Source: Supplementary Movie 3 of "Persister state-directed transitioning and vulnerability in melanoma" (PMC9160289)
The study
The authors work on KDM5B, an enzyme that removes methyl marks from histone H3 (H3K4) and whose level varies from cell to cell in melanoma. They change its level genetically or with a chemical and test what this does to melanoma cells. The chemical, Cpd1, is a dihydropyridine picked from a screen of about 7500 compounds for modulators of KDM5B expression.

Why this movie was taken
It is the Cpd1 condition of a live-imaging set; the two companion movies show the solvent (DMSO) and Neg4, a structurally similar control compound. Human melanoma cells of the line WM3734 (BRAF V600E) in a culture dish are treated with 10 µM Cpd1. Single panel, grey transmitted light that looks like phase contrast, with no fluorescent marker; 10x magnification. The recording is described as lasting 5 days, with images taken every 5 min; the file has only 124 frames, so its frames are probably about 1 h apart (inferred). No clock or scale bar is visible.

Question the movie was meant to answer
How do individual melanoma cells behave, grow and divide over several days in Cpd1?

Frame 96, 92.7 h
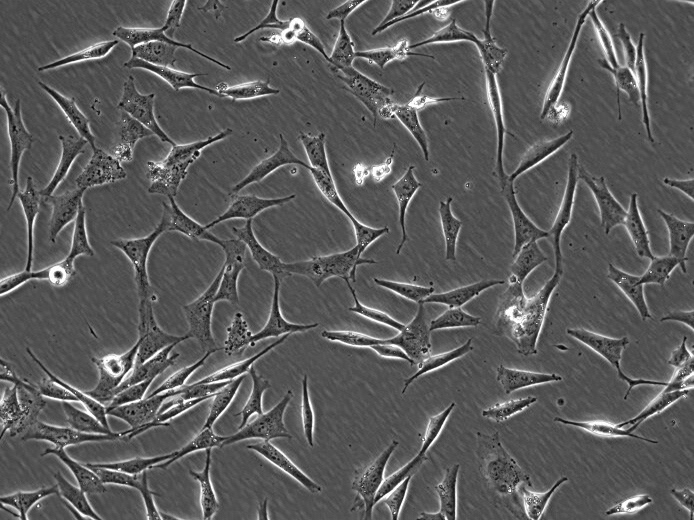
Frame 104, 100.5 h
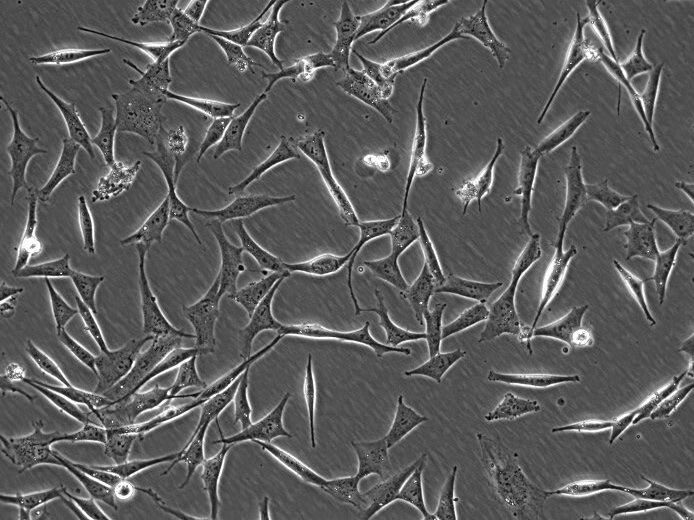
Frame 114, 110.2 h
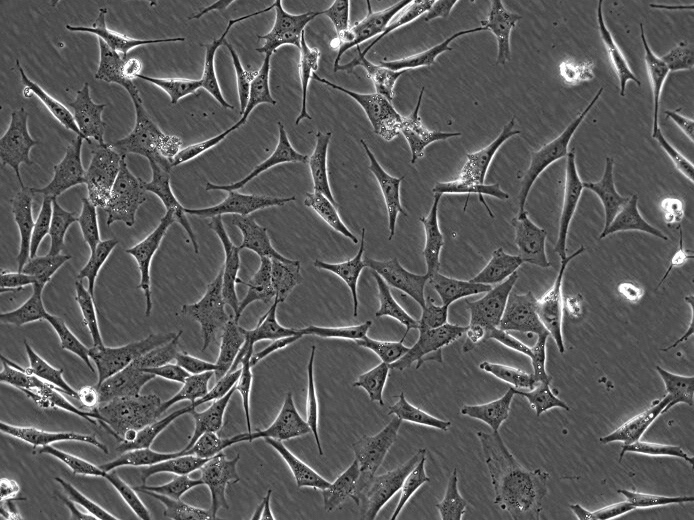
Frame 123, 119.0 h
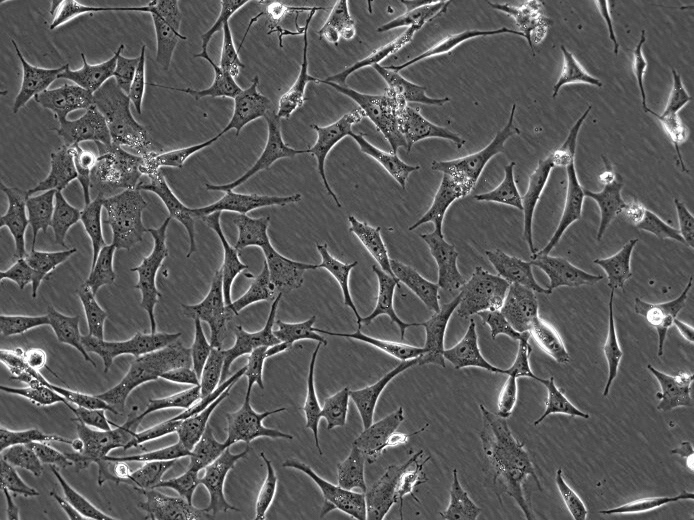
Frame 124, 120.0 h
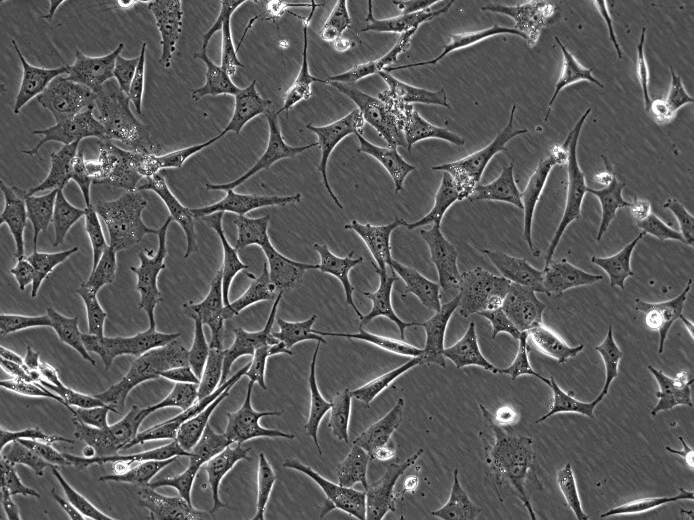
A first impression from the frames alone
A living cell keeps bright granular cargo for about a day while the clump spreads into scattered grains. At 95.6-100.5 h a compact, bright clump lies at the trailing end of a crawling cell. It stays with what appears to be the same cell through 120 h, while the carrier crawls, joins neighbours and broadens, and the material becomes dispersed grains over its body. Long retention with dispersal fits engulfment and slow digestion of a dead neighbour better than a loose passenger. Adhesive debris or internal vesicles remain possible. Another clump elsewhere simply detaches near 109 h.

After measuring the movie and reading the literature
Melanoma cell collects and keeps granular debris
In the compound-treated dish one crawling melanoma cell picks up a loose, bright granular clump (probably remains of a dead cell) and keeps it for about 25 hours while it loosens into grains beside the nucleus; this may be swallowing, but the film cannot show that the material is inside.

Whether the material is inside the cell is untested and cannot be tested on single-plane phase contrast. One argument for uptake, long retention, failed against the DMSO control. With that said first, the observation itself holds.

A granular, bright clump is absent from the spot at frame 97, lies free beside an elongated cell at 98, and sits on that cell's end from 99. It stays with the same cell in 26 of 26 frames, about 25 h, while the carrier shortens, spreads and is crossed by neighbours. The clump loosens: textured area in a fixed window goes from 620 to 1,092 and then 990 px, and halo-bright pixels go 117, 164, 137, 62, with a step in brightness at frames 116-117. The change is not steady, and grain contrast does not fall. By the end a cluster of grains lies beside the nucleus, not over the whole body.

This check adds the direction: the material came from outside, so the carrier's own vesicles are not its source. That it is a dead neighbour is inferred from its cell-like size and from cells breaking up in the field; the donor was not found.

The first reader argued that long retention favours engulfment. In DMSO, one clump stays compact on cells in sampled frames 72-114 and is then free and intact at 116-126, with little lasting trend; its identity through crowded frames is probable. Passive carriage can thus last even longer. Spreading and halo loss do separate the two cases and favour uptake. Against it, the Cpd1 mass bulges past the outline at 116-118 and ends at a junction of three cells. I put uptake at about 50% and surface or between-cell debris at about 38%.

One further Cpd1 carrier goes from clump to grains, and grain-laden cells gather at upper left but were not followed singly. I recognised no full sequence in 2 control movies, from sampled frames only; the automatic detector failed there. No Cpd1 effect is shown.

The source paper uses the movies for cell number and cytokinesis time; I found no mention of debris uptake in the text searched or the supplement. Melanoma lines engulfing dead cells of their own line is published (PMC10453162, a check, heat-killed cells, 5 h). What remains new is an unlabelled, day-long example in one to two cells. A z-stack with membrane and acid-sensitive labels, and the original 5-min frames around 97-99 and 116-119, would decide it.

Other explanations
1. Sticky debris spread on the cell surface or held between cells, never internalised: about 38%. For: one DMSO clump stays compact on cells in sampled frames 72-114 and is then free and intact at 116-126; its identity across the crowded frames 94-104, with jumps of some 30-50 px between samples, is probable, not proven. Also for: the Cpd1 mass bulges past the edge and ends at a cell junction. Against: it spreads and loses halo as the DMSO clump does not.
2. The grains mainly pass to or belong to a neighbour after frame 119: about 7%; a partial contribution is likely.
3. The carrier's own vesicles, lipid or pigment as source of the clump: under 3%, since it arrives from outside; they may add late grains, as other Cpd1 cells hold bright dots.
4. Compound precipitate: about 2%; not excluded chemically. Against: cell-like size, and blebbing, breaking cells in the same field.
5. Tracking error or imaging artefact: very unlikely.

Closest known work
Nearest: PMC10453162 (opened; Results read only in part). Same: human melanoma lines take up dead cells of their own line (adherent rates 2.2-13.0%, mean 7.5%). Differs: heat-killed labelled cells, fixed after 5 h, round whole-cell inclusions with a crescent host nucleus. Left as new, if uptake is real: an unlabelled live example in WM3734 under Cpd1, where a loose clump is picked up and loosens into grains over about a day; one to two cells.
PMC6695441 (opened passages): 21 normal cell lines phagocytose; live dyes; not melanoma.
PMC7648987 (abstract only): senescence and non-professional phagocytosis.
PMC7864402 (abstract only): cell cycle and non-professional phagocytosis in normal cells.
PMC4922577 (abstract only): processing of engulfed corpses by fly epithelial cells.

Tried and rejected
Automatic whole-field grain detector: rejected, since it marks crossing edges in crowded control fields. Taken at face value it runs against a Cpd1 effect at late times (marked fraction 0.15 in Cpd1, 0.35 in DMSO, 0.34 in Neg4) and for one early (0.18, 0.10, 0.11); neither is used.
Area values of a check: rejected because the mask nearly fills its window; a check replaced them.
Donor search: the clump at upper right (about x 565, y 110) is still there at frame 98, so is not the source; one on a cell about 190 px below shrinks between frames 97 and 98 and could be, unproven.
Short-lived clumps in DMSO frame 80 and Neg4 frame 112: gone two frames later.
Not done: a blind, density-matched count of grain-laden cells in all three movies.

